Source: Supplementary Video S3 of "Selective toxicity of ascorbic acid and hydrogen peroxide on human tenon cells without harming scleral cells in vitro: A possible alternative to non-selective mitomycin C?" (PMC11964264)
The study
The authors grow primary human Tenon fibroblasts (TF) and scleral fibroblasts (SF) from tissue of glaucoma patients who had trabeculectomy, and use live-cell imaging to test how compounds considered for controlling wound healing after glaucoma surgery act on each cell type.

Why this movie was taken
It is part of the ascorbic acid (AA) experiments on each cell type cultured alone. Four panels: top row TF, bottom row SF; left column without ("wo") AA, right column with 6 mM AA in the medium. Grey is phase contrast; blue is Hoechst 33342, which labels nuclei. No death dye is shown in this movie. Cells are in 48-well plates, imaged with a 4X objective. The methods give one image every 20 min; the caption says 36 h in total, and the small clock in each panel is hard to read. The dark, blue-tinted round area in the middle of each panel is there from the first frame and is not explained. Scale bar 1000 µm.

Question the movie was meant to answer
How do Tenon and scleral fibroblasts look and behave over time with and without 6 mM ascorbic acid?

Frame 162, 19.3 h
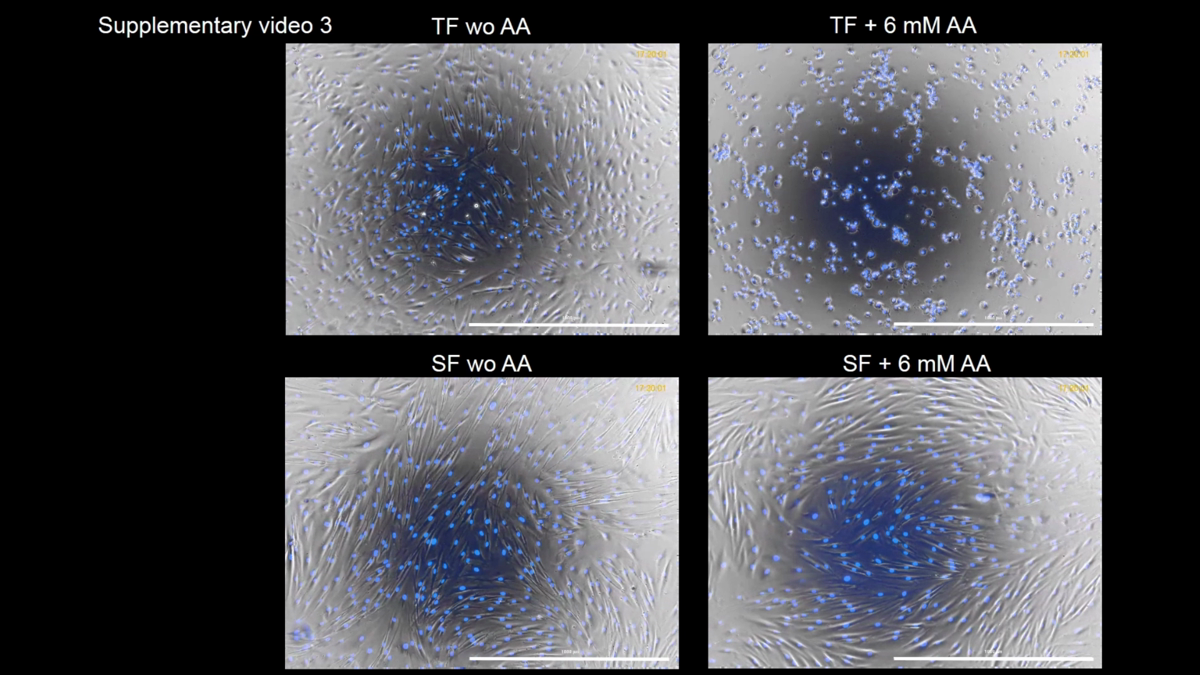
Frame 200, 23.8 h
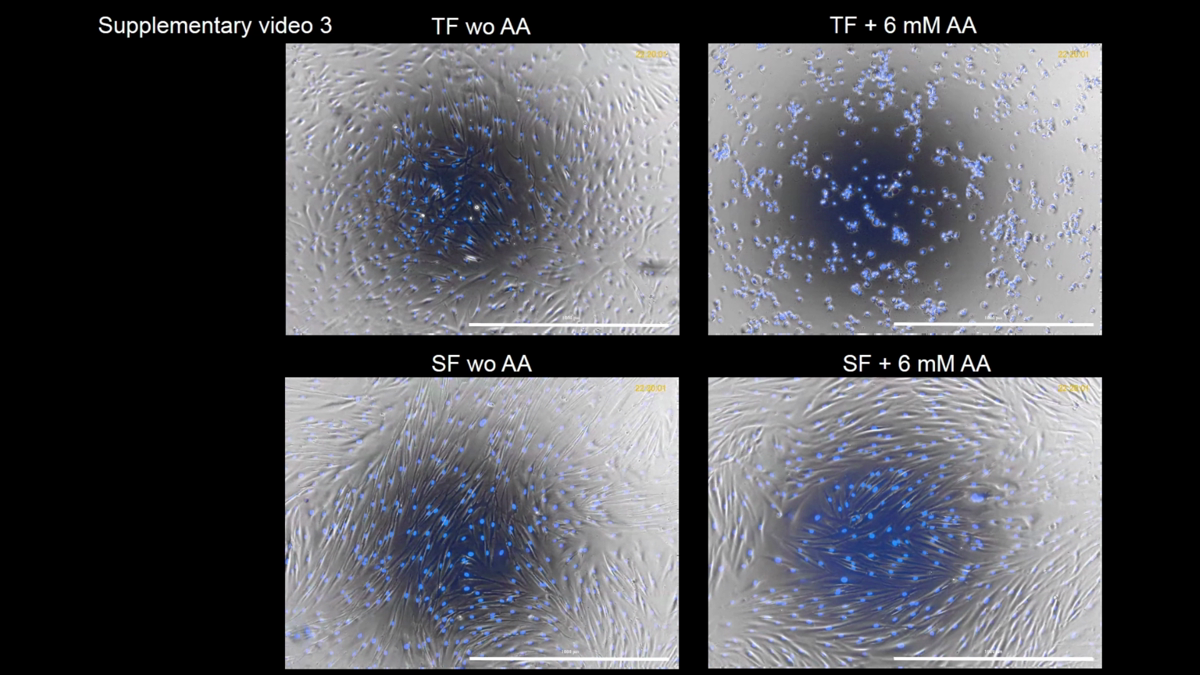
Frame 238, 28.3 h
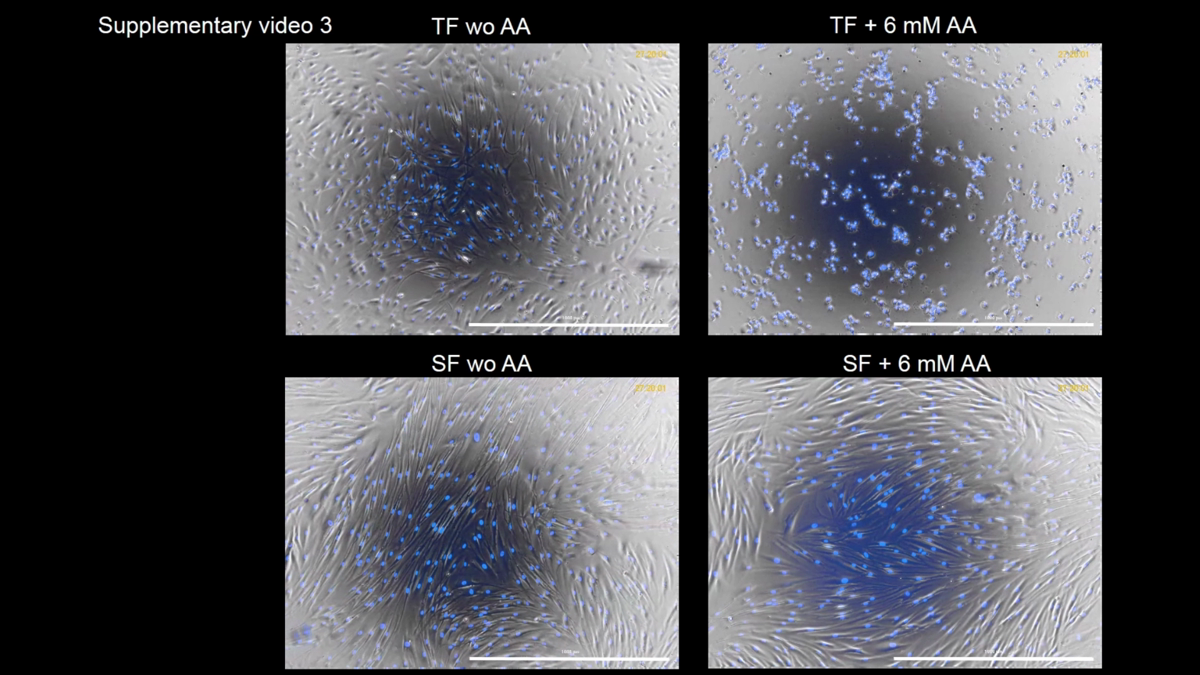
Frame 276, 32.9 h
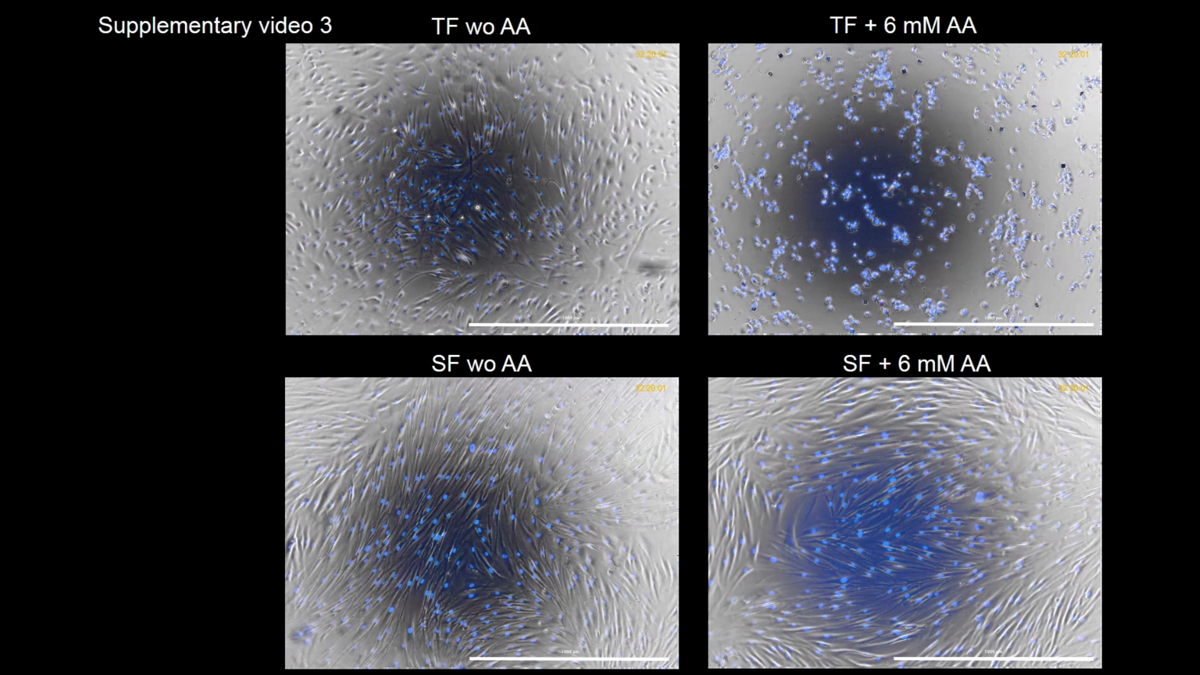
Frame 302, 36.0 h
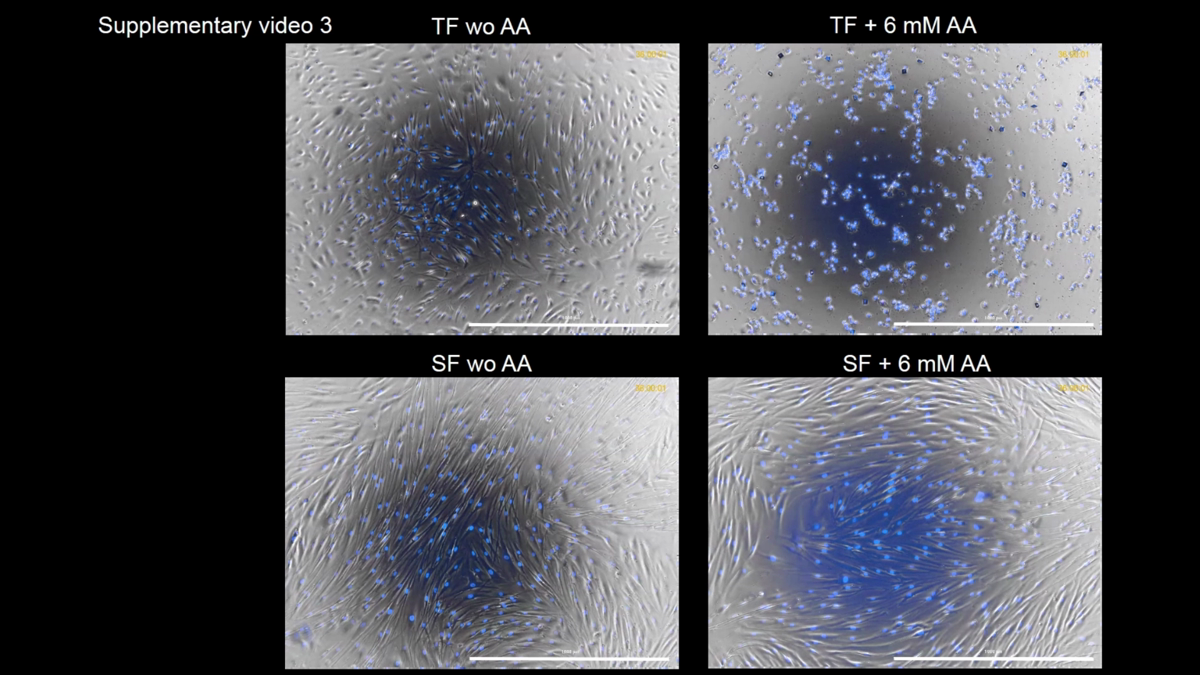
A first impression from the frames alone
Sharp-edged particles appear and grow only in the ascorbate-treated Tenon well. Seen: dark specks appear from about 24 h at previously clear places, grow without moving into squares and diamonds of about 20 µm, and have no obvious counterpart in the treated scleral well. Established: ascorbate can break down to oxalate, and oxalate precipitates with calcium. Inference: dead Tenon cells may seed or feed crystallisation, while living scleral cells may prevent it. A phosphate salt, evaporation or chance in one well is possible. Crystals could injure cells or confound long assays.

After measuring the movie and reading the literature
Crystals grow among vitamin C-killed eye cells
In the one dish of Tenon cells killed by a high dose of vitamin C, square and diamond-shaped crystals appeared about a day into the film and kept growing, while no full-sized ones were found in the one equally treated dish of living scleral cells; they may be calcium oxalate from decaying vitamin C, but neither their composition nor the reason for the difference was tested.

First, what cannot be decided. The film has one well per condition, no cell-free ascorbate well, no well killed by other means, and no test of composition. The paper's other ascorbate movies stop at 24 h, just when crystals become visible, so repetition is untestable.

What is seen is clear. Tenon fibroblasts in 6 mM ascorbate round up in the first half-day. Hours later, pinpoint dark specks appear on the floor of that well, stay in place and enlarge into squares, diamonds and lozenges 20-26 µm across. Of ten followed, nine became lastingly detectable at 23.0-26.3 h and one, in dimmer ground, at about 29.5 h. Small dips of one or two pixels interrupt growth in three. This is crystal growth, not debris or drift.

The contrast between wells holds for full-sized crystals. A detector of stationary dark objects finds 18 candidates in the treated Tenon panel, about 11 of the 12 largest convincing by eye, and one in each other panel, none a crystal by eye. Real crystals pasted into each panel were recovered 120 of 120 times, though under favourable conditions. A cruder first count gave 16 against 6, 9 and 4, inflated by dim ground and cell gaps. Small or pale crystals under scleral cells remain possible.

The best guess is calcium oxalate, about 55%. Oxidised ascorbate can yield oxalate without enzymes, medium contains calcium, and the outlines resemble bipyramids of calcium oxalate dihydrate. Against this, hydrogen peroxide at acidic pH gave mostly oxalyl-threonate, not free oxalate, and the crystals turn blue late for an unknown reason. Hoechst at 28 nM cannot be their bulk. Phosphate, another organic solid and a quirk of one well remain open.

The first reader's cause, that dead Tenon cells feed crystals and living scleral cells prevent them, is untested. Some crystals start beside cells, others on bare floor. Blue haze rises most in the living scleral ascorbate well, so chemical change may not be confined to the killed one.

The paper does not mention crystals in the text or supplements searched. Fig 2c at 24 h has dark dots in both cell types, too coarse to judge. The crystals follow death and do not alter the survival result. The nearest opened work, a review of ascorbate breakdown, covers the proposed chemistry; what is left is its possible live appearance in one killed well. Its use is as a caution for ascorbate assays beyond a day.

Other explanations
1. Calcium or magnesium phosphate from medium and lysed cells, 0.15. For: dead cells release phosphate. Against: AA acidifies medium (8 mM lowers pH to 6.8). Untested.
2. Dye crystals, 0.05. For: late blue colour. Against: Hoechst is only 28 nM, too little to form these solids; they are dark before blue. Dye sticking to another crystal is plausible. PI was listed at 2 µg/ml and is not shown here, so its presence in the crystals is untested.
3. Evaporation or a quirk of one well, 0.15. For: one well per condition. Against: none in three other wells; humidity chamber.
4. Another ascorbate-derived or organic solid, 0.1. For: only an AA well has it. Against: calcium ascorbate and threonate are very soluble (established knowledge).
5. Debris, focus drift or compression: below 0.02, because ten objects enlarge in place over 6-13 h and become faceted.
6. The same crystals present but missed in SF+AA: unlikely for full-sized dark ones (120/120 implants), open for small or pale ones and outside the field.

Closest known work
PMC11066805 (opened), nearest: review of ascorbate breakdown in plants, including non-enzymatic oxalate formation and calcium oxalate crystals. Same proposed precursor and solid; no human culture, time-lapse or killed cells.
PMC6225978 (opened): cell-free oxidation at pH 4.7; H2O2 mainly gives oxalyl-threonate, Fenton mixture gives oxalate. Same chemistry, partly against a direct H2O2 route; no crystals.
PMC5543119 (opened): calcium oxalate dihydrate bipyramids and kidney-cell toxicity. Similar shape; crystals made beforehand.
PMC10821746, PMC6186097 (listings only): oxalate nephropathy after vitamin C-rich intake. Same precursor and solid; in kidney.
Left as new: live growth of faceted crystals in one ascorbate-treated, killed fibroblast well. Eight searches found no such report; title/abstract searching makes this weak evidence.

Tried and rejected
First dark-spot count, without a brightness limit: 16 late in TF+AA but 6, 9 and 4 in TF without, SF without and SF+AA; the contrast was weaker because the dim centre and cell gaps passed the test. Restricting to bright ground gave 18 against 1, 1, 1 and was checked by implants. One run of that test returned nothing. Tiny-speck counts rejected: rise only in the last image. Blue haze rises in SF+AA (41 to 72) and a little in TF+AA (23 to 29, after a dip to 18) and falls in untreated panels; an ascorbate product or display scaling cannot be separated in an 8-bit composite, and it counts against chemistry confined to the killed well. Crystals as cause of death rejected on timing: rounding in the supplied frames is complete hours before crystals show, and published PI curves plateau by roughly 14-18 h; no death dye is shown in this movie. Whether crystals start near dead cells more often than chance was not tested: some begin beside cells (C, D), others on bare floor (A, B, F).

